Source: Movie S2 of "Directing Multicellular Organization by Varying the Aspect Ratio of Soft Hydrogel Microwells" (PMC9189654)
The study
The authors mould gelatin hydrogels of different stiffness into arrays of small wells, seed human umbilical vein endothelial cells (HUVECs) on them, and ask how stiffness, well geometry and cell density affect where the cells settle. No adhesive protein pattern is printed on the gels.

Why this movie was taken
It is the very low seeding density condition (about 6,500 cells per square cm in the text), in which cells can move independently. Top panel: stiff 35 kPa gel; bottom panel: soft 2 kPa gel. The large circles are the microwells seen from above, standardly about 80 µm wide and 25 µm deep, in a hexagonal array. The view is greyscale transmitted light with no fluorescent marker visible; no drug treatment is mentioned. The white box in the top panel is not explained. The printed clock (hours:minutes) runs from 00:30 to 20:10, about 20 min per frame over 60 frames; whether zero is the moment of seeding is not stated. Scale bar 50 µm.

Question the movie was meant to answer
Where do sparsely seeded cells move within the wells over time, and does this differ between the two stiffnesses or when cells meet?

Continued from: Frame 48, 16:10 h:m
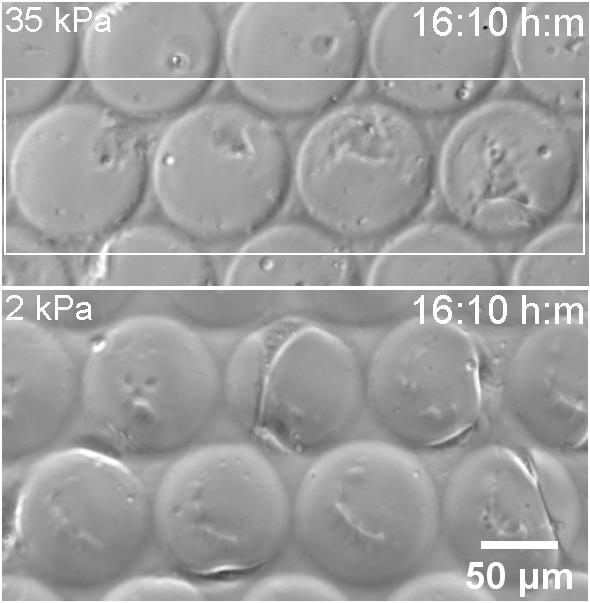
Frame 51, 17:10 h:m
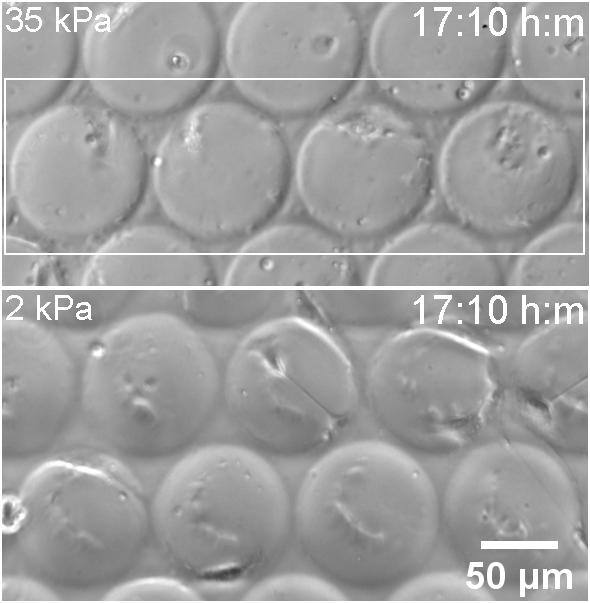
The HUVECs on 2 kPa come together at a ridge and then separate, so contact does not hold them as a group. Beside the upper right well, several processes converge on one ridge at 16:30, and one strand from there already spans about 80 µm across the lower well. At 16:50 two cells bordering the upper well remain linked by a thread, which is gone by 17:10: one cell lines the upper rim and the other spreads onto the floor with a ragged margin, while the long strand has thinned to a trace. This would fit contact inhibition, or the repeated attachment and detachment described for endothelial pairs on compliant gels (PMC4133044), although ordinary rear release remains possible.

In the neighbouring well the strap is gone by 16:30. One cell moves along the outer rim; another, perhaps a daughter, crosses the floor, trailing a roughly 60 µm tether. Both rims bend beside the cells, again suggesting traction. At the far left, a cell on the ridge rounds up by 16:50 and the rim it had bent relaxes, so it too lets go, possibly for mitosis or detachment.

On 35 kPa, the wells stay circular. The third cell gathers behind a wall-to-wall chord, the second follows the upper wall, and the last releases its lower contacts and compacts on the floor.

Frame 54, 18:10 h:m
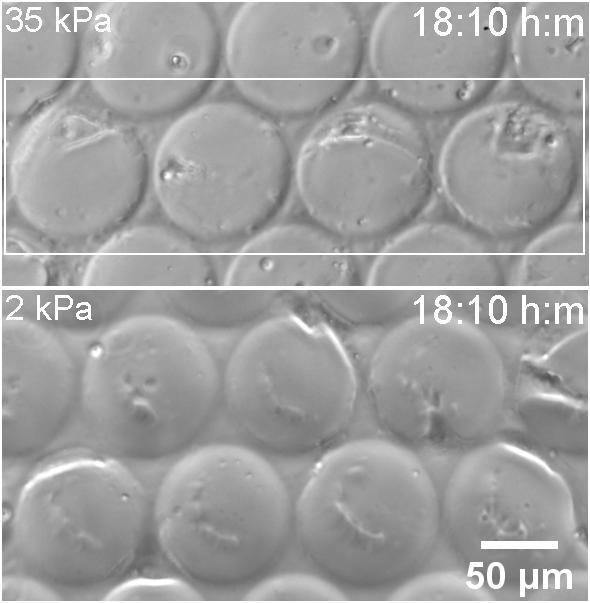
The HUVECs on 2 kPa are increasingly using rims and ridges, while all four boxed cells on 35 kPa now lie at or near a wall. On soft gel, the tethered cell first pulls its body up to the upper rim, then loses the tether by 18:10, so rear release completes its climb. The neighbouring rim cell probably slides around the ridge: its well's flattened rim rounds up as a bent, bright edge appears on the well below. This again fits elastic recoil where traction ends and deformation where it begins. A floor cell draws into a curved sheet, then compacts at the lower wall. At the right, a ridge cell pulls the rim into sharp points. The rounded far-left cell appears to re-spread by 17:30, arguing against detachment; division stays unresolved at the field edge.

On 35 kPa, the first cell rounds, then spreads behind a straight chord; the third's chord becomes a concave arch between held anchors. The second compacts at the side wall, and the last moves off the floor. The wells stay circular.

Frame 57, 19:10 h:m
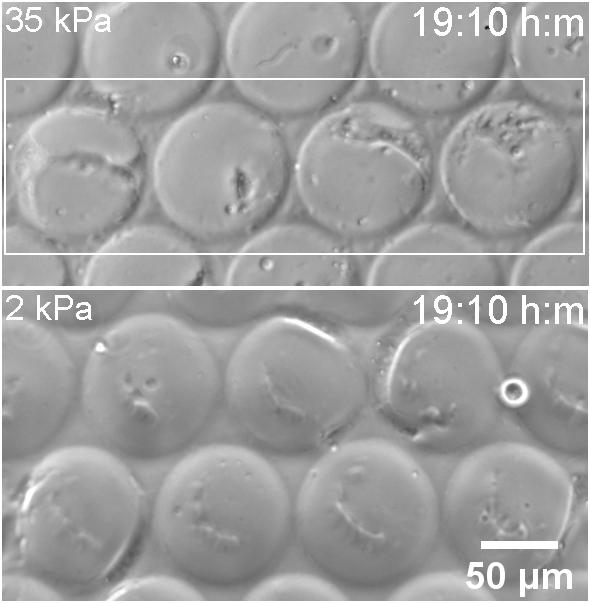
The HUVECs on 2 kPa keep sliding along ridges and bending the gel beneath them, and one has abruptly released its grip. The right-hand ridge cell still pulls its rim into points at 18:30; by 18:50 it is a refractile sphere a little under 20 µm across and the distorted rim has returned to a smooth curve, again pointing to elastic recoil. It stays round at 19:10, so mitotic entry is plausible, but with no division visible, detachment remains possible. In the next well, the compact floor cell stretches along the wall by 18:30, then stays inside as a curved body on the lower wall. The rim flattening opposite is probably the work of a second cell, which reaches this side of the ridge as the neighbouring well's rim beside it rounds up. Three other rim deformations shift around their wells, apparently travelling with ridge cells.

On 35 kPa, residence at the wall proves temporary again, with the wells still circular. The first cell stretches into a strand across mid-well, and the second leaves the side wall, crossing roughly 40 µm of floor. The third loses its left anchor but holds the right, while the last flattens along its wall.

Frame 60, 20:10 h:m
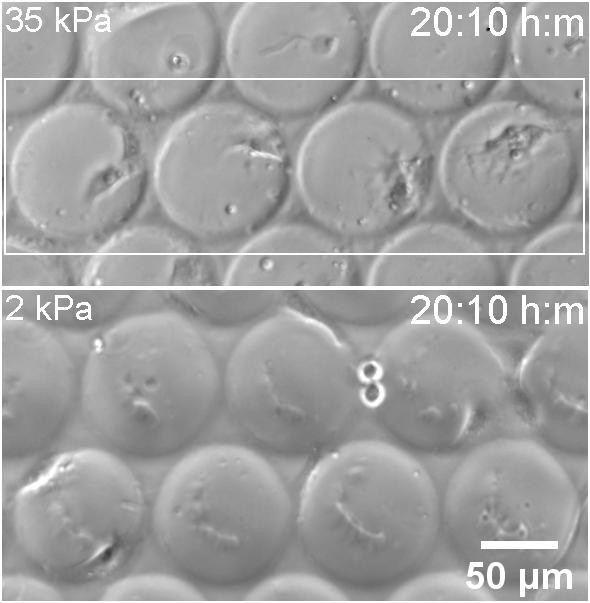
The HUVECs on 2 kPa go through two divisions in quick succession, so the gel supports proliferation as well as migration. The right-hand sphere was mitotic, not detached: it is a doublet by 19:30, its daughters elongate by 19:50, and by 20:10 they have spread along the ridge and the next well's rim is bent. The neighbouring rim cell still pulls its rim straight at 19:30, rounds by 19:50 as the rim relaxes, and is a doublet by 20:10. Traction thus disappears with rounding and probably returns as daughters rebuild adhesions. Nearby, a floor cell contracts into a strap, then swings to the side wall.

On 35 kPa, the first cell loses its left anchor after 19:30 and recoils to the right wall. The second and third reach their right walls, while the last gathers slightly inward; boxed wells stay circular.

Cells on both gels favour edges without settling permanently. Ridge use looks greater on 2 kPa, but few cells are visible and contact-driven avoidance remains unproven.

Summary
Attached HUVECs migrate by protruding lamellae, anchoring at separated sites, pulling themselves taut and releasing one end. In both gels, the well side is a recurrent but reversible stop. At 00:30 the soft-gel cells lie mostly on floors; by 04:30 several hug walls, at 07:10 they stretch across wells again, and after about 12:30 they increasingly occupy rims and ridges. Soft rims bend inward by several µm beside spread cells and round up when these leave or round for mitosis, so traction probably deforms the gel. Soft-gel cells divide at about 15:10, 19:30 and 20:10, and a stiff-gel cell above the box at about 14:10.

On 35 kPa, a cell draws out a wall-anchored thread at 04:30, a wall-to-wall strand at 07:10 and a strap at 13:30. All four boxed cells are at or near walls around 18:10, but two return to the floor by 19:10. At 20:10 three lie at their right walls and the fourth is slightly inward. The boxed wells stay circular.

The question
The movie answers this partly. Sparse cells on both gels explore whole wells and return to walls (04:30, 18:10, 20:10), but often leave again (07:10, 19:10). The clearest difference is what happens later. On 2 kPa, the central floor's share of the area changed by cells falls from about 50% in the first 4 h to under 10% in the last 4 h, while rim plus ridge rises from about 13% to 50%; bent rims inflate this, but the ridge alone goes from 6% to 30%. On 35 kPa the shares move little (floor 33% to 24%, rim plus ridge 31% to 34%), and boxed cells mostly stay in their wells, one of them off the wall for much of the first 10 h. With few wells and one field per gel this is a strong suggestion, and stiff-gel cells outside the box also use rims.

Neighbours may matter on soft gel. Around 12:30 two cells meet or nearly meet end to end, one moves out onto the ridge, and it then follows the other along the edge. Other close encounters end in separation (16:30-17:10), and no stable group forms. The shift to rims begins well before 12:30, so that meeting is not its only trigger. In the denser companion movie, soft-gel cells come to line the ridges between wells, whereas stiff-gel cells remain mostly inside, which fits an edge preference that neighbours reinforce. In earlier work, endothelial cells on soft gels reduced each other's motility, and on intermediate gels pairs repeatedly attached and detached (PMC4133044). Contact-promoted edge movement is plausible here but rests on one pair.

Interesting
1. *Soft rims behave like elastic traction gauges.* Rims bend beside spread cells and recover at rounding (14:50, 18:50, 19:50), by up to about 7 µm in the first case. I am fairly confident, though cell edges can mimic a bent rim. Beads in the gel, with membrane and actin labels, would separate the two; blebbistatin should relax the rims.

2. *Cells divide where they are already living.* The three clear soft-gel divisions occur on ridges, and the stiff-gel one at the side inside its well. Ridges may favour mitosis, but these sites also match where cells spend time late in each panel. Four events make either reading weak. Cell-cycle reporters and division positions normalised to residence time, on both gels, would test this.

3. *Soft floors carry persistent creases, similarly placed in several wells and unchanged after cells leave (13:30, 20:10).* They probably come from moulding or gel swelling, with residue an alternative; confidence is moderate. Because early cells often lie near them, they could guide cells and confound the stiffness comparison. Imaging cell-free wells by confocal microscopy, then tracking cells in creased and smooth 2 kPa wells, would show this.

